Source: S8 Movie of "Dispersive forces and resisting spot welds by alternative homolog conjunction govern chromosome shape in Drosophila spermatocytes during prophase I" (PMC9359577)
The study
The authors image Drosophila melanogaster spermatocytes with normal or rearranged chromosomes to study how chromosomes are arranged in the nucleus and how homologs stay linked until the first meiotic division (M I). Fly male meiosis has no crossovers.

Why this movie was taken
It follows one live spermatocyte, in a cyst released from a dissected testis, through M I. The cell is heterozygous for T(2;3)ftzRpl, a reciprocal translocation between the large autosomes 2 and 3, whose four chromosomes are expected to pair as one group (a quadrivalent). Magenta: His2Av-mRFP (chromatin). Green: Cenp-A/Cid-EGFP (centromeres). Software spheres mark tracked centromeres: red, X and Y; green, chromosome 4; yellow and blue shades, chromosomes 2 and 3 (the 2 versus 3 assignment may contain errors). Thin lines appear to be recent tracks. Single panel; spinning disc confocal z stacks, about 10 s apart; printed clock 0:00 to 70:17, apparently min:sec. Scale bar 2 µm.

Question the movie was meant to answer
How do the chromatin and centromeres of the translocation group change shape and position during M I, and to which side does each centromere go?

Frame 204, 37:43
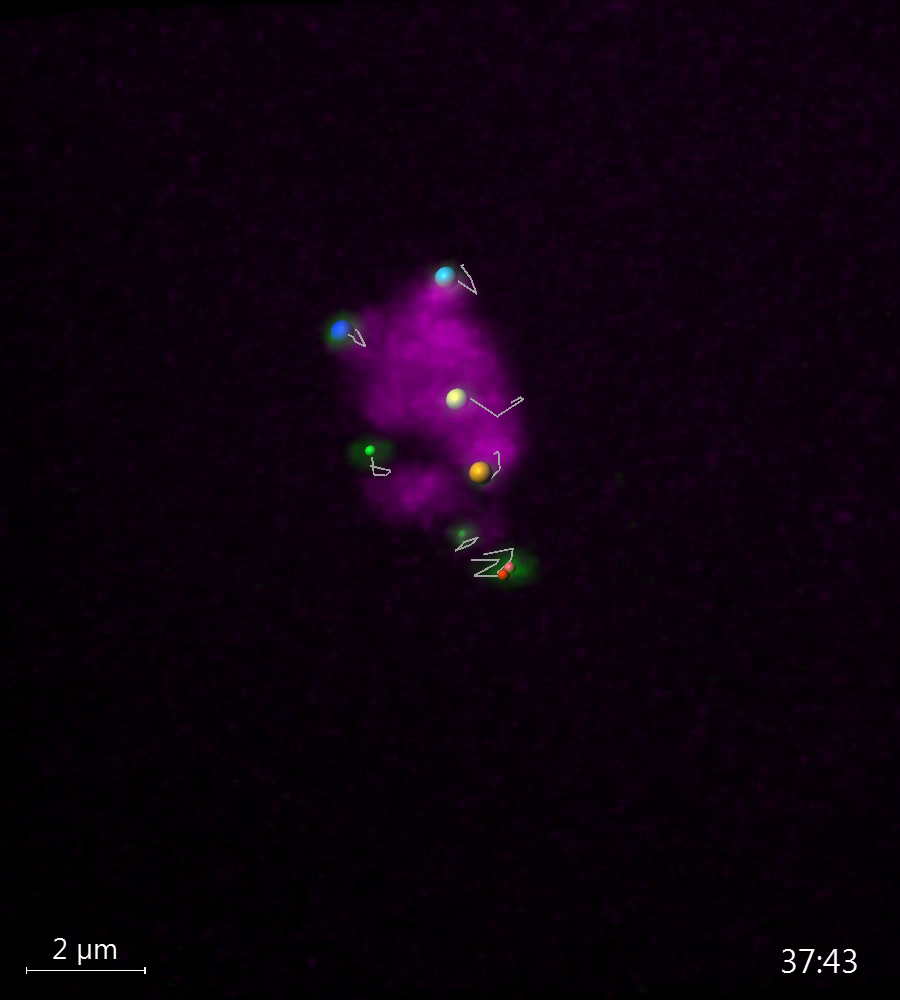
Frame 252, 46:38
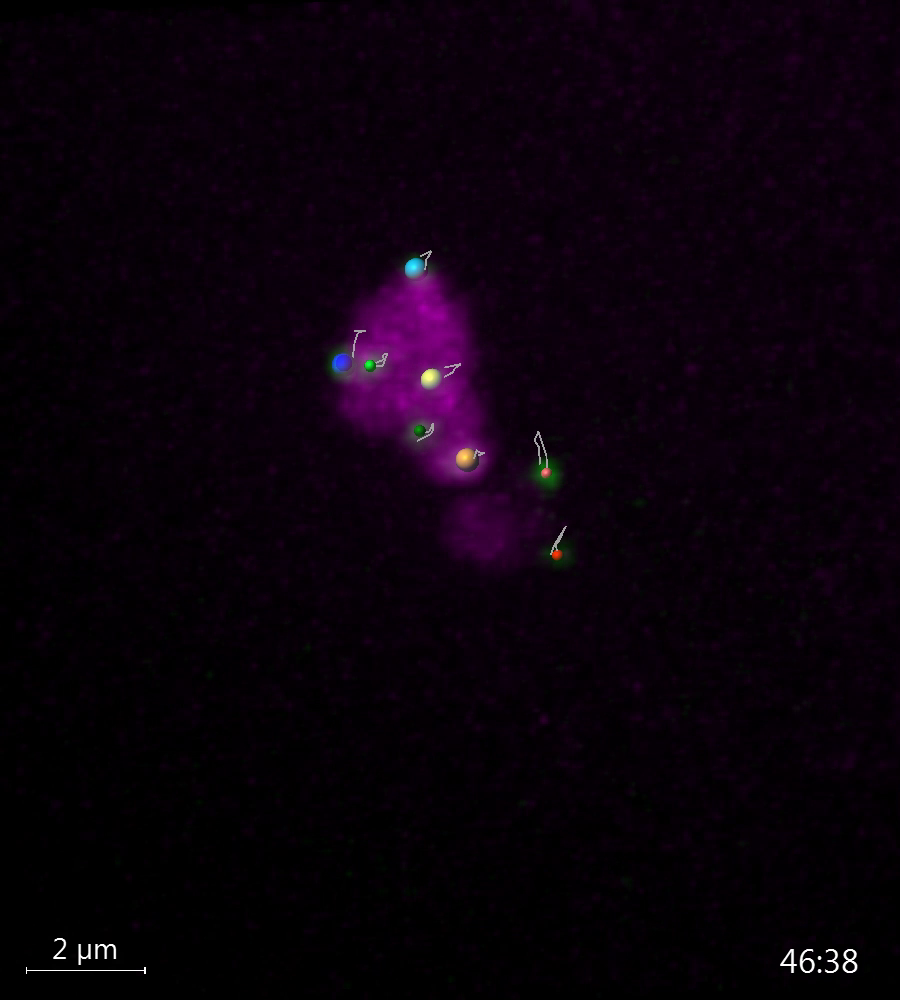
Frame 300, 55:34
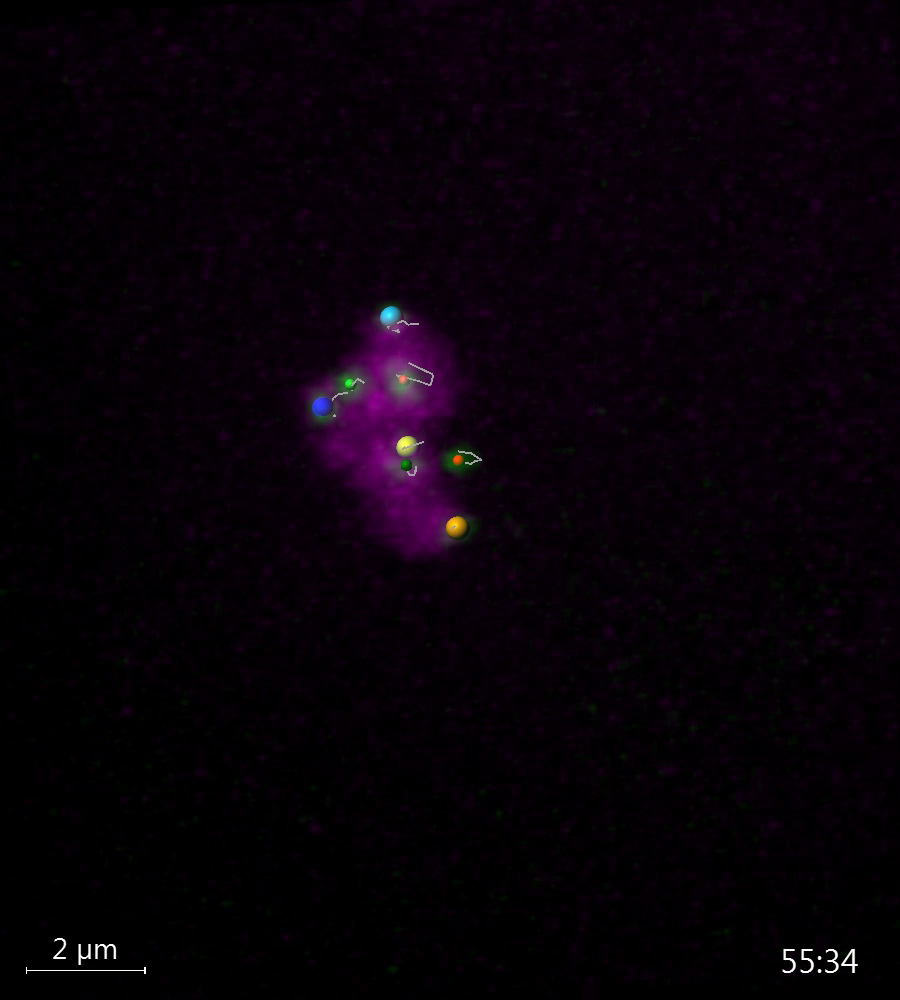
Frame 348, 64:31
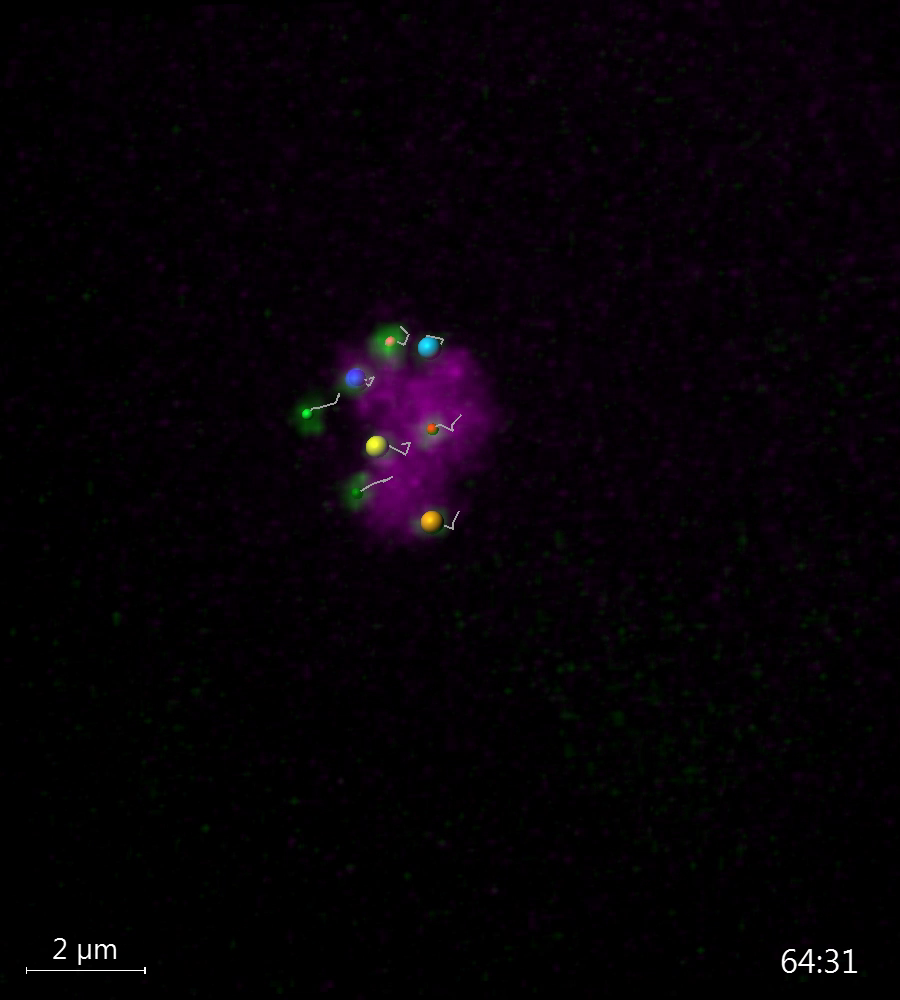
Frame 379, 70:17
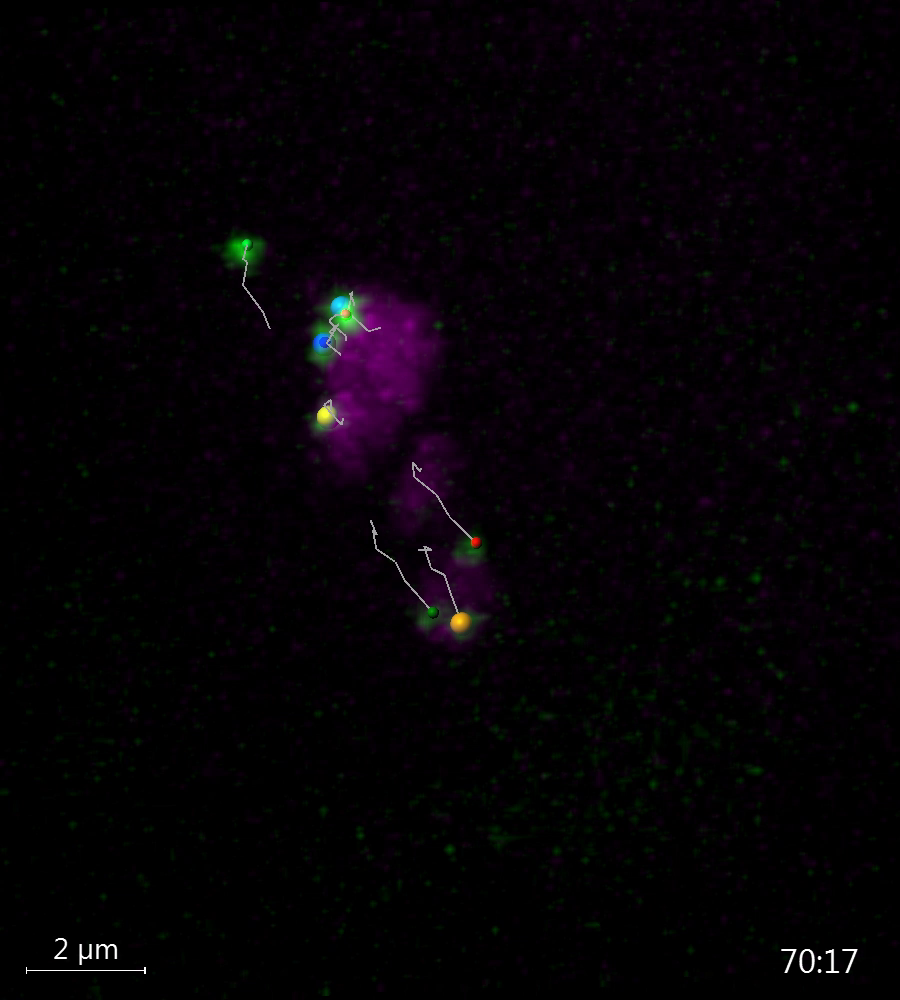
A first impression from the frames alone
A 2/3 centromere stays midway for almost 30 min, then anaphase I starts with a three-against-one grouping. The frames show one 2/3 centromere leaving its partner about 40 min and staying near the middle while the outermost centromeres hold opposite ends. At 70:17 one 2/3 centromere leaves with a small His2Av mass and three remain with the large mass. A normal bivalent has two kinetochores to balance; a four-kinetochore group can be under tension overall while one member is unattached, merotelic, or attached to the wrong pole. Inference: the cell entered anaphase because the group as a whole satisfied the checkpoint, or because a weak checkpoint did not wait for this member. The three-against-one count does not depend on the 2 versus 3 assignment.

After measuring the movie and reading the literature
One centromere sits inward before uneven split
In one fly sperm-precursor cell whose four linked chromosomes split three to one, a fourth centromere appeared to sit near the middle of the group, rather than out with the two it left with, for almost half an hour before separation began; why is unknown.

What cannot be tested comes first: this movie has no microtubules, poles, checkpoint markers, depth or telophase, so why the centromere sits where it does is open. The feature is seen in one cell. The only other three-to-one cell I could see, a still in Fig 4A from another translocation, does not show it.

In fly male meiosis a translocation ties chromosomes 2 and 3 into a four-centromere group. Here the ring is folded at about 36 min on the clock, when one centromere jumps inward. It then lies at 0.51 ± 0.06 of the way from its two later companions to the lone centromere for about 28 min, drifting toward the companions after 60 min. The same measure in one 2:2 cell finds no midway centromere; two others, viewed only, look alike.

Against the midpoints of the chromosome 4 and XY pairs, the centromere is within about 0.8 µm of the equator, at first on the lone centromere's side, and within about 0.2 µm in the first two minutes of anaphase. The published view of the same cell disagrees. In Fig 5A, read by eye, it is about a third of the way along, on the majority side of the authors' plane. Both views put it inward of its companions; only the movie's view makes it midway. The chromatin gap opens on the lone centromere's side, so the three-to-one opening is well supported, though the file ends before telophase.

The paper filmed and plots this cell as three-to-one, and says that one centromere was pulled toward the more distant pole to join two others. It also raises stabilisation by three-to-one orientation. What remains new is the measured stay and inward position.

The authors' reading, a kinetochore facing the majority pole and held inward by linked chromatin, is my leading one. A weak or merotelic attachment is a close rival, inferred from free univalents of mnm mutants that stay at the equator and are presumed merotelic (PMC5957430). The lack of early poleward travel favours the rival, but its companions also advance little. Projection accounts for some of the effect.

The checkpoint idea is undecided. Anaphase came about 44 min after nuclear envelope breakdown, against about 40.5 min in the 2:2 cell, one cell each. The result is a modest detail in a published cell. Scoring the authors' other three-to-one cells in 3D would show whether it recurs.

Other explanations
1) Weak or merotelic attachment with near-zero net pull (~35%). For: long stable inward place; equator position; in mnm mutants of the same laboratory, free univalents stay at the equator, are assumed merotelic and move slowly to one pole at telophase. Against: Fig 5A view places it on the majority side; absent in the second 3:1 cell; no microtubules.
2) Projection makes it look more central than it is (~15%). For: 0.33 in the figure view against ~0.52 in the movie. Against: still inward of both companions in each view.
3) Tracking swap at frames 193-195 (~5%): alters history, not the later position or count.
Checkpoint satisfied, silent or weak: undecided. Anaphase came ~44 min after NEBD here and ~40.5 min in the 2:2 cell S9, one cell each: neither delay nor its absence is established.

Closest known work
PMC9359577 (source; opened): same cell and outcome, distortion described and plotted; left as new: only the measured duration and inward position in one cell. PMC5957430 (opened, passages): class II univalents in mnm mutants (38% of 96) stay at the equator, assumed merotelic; differs because these are free univalents. PMC11477388 (opened, part): mantid 2:1 trivalent aligns at the equator and divides; it restates that artificial multivalents shift toward the pole with more kinetochores; no equatorial kinetochore. PMC1083687 (checkpoint in fly spermatocytes): tried, not available, not read. Seven searches showed no live report of a midway centromere in a 3:1 quadrivalent.

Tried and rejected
Depth from sphere shading: unusable, colours mix with fluorescence. His2Av mass ratio: not used, XY and chr4 chromatin are mixed in. Delay of anaphase: 44 versus 40.5 min, one cell each, no inference. Force balance (group displaced toward the single's pole): not pressed, because the axis is projected and Fig 5A's plane disagrees. My first draft ranked merotely first and overlooked that the Fig 4A 3:1 cell lacks the feature and that the Fig 5A view gives ~0.33; both lowered it.

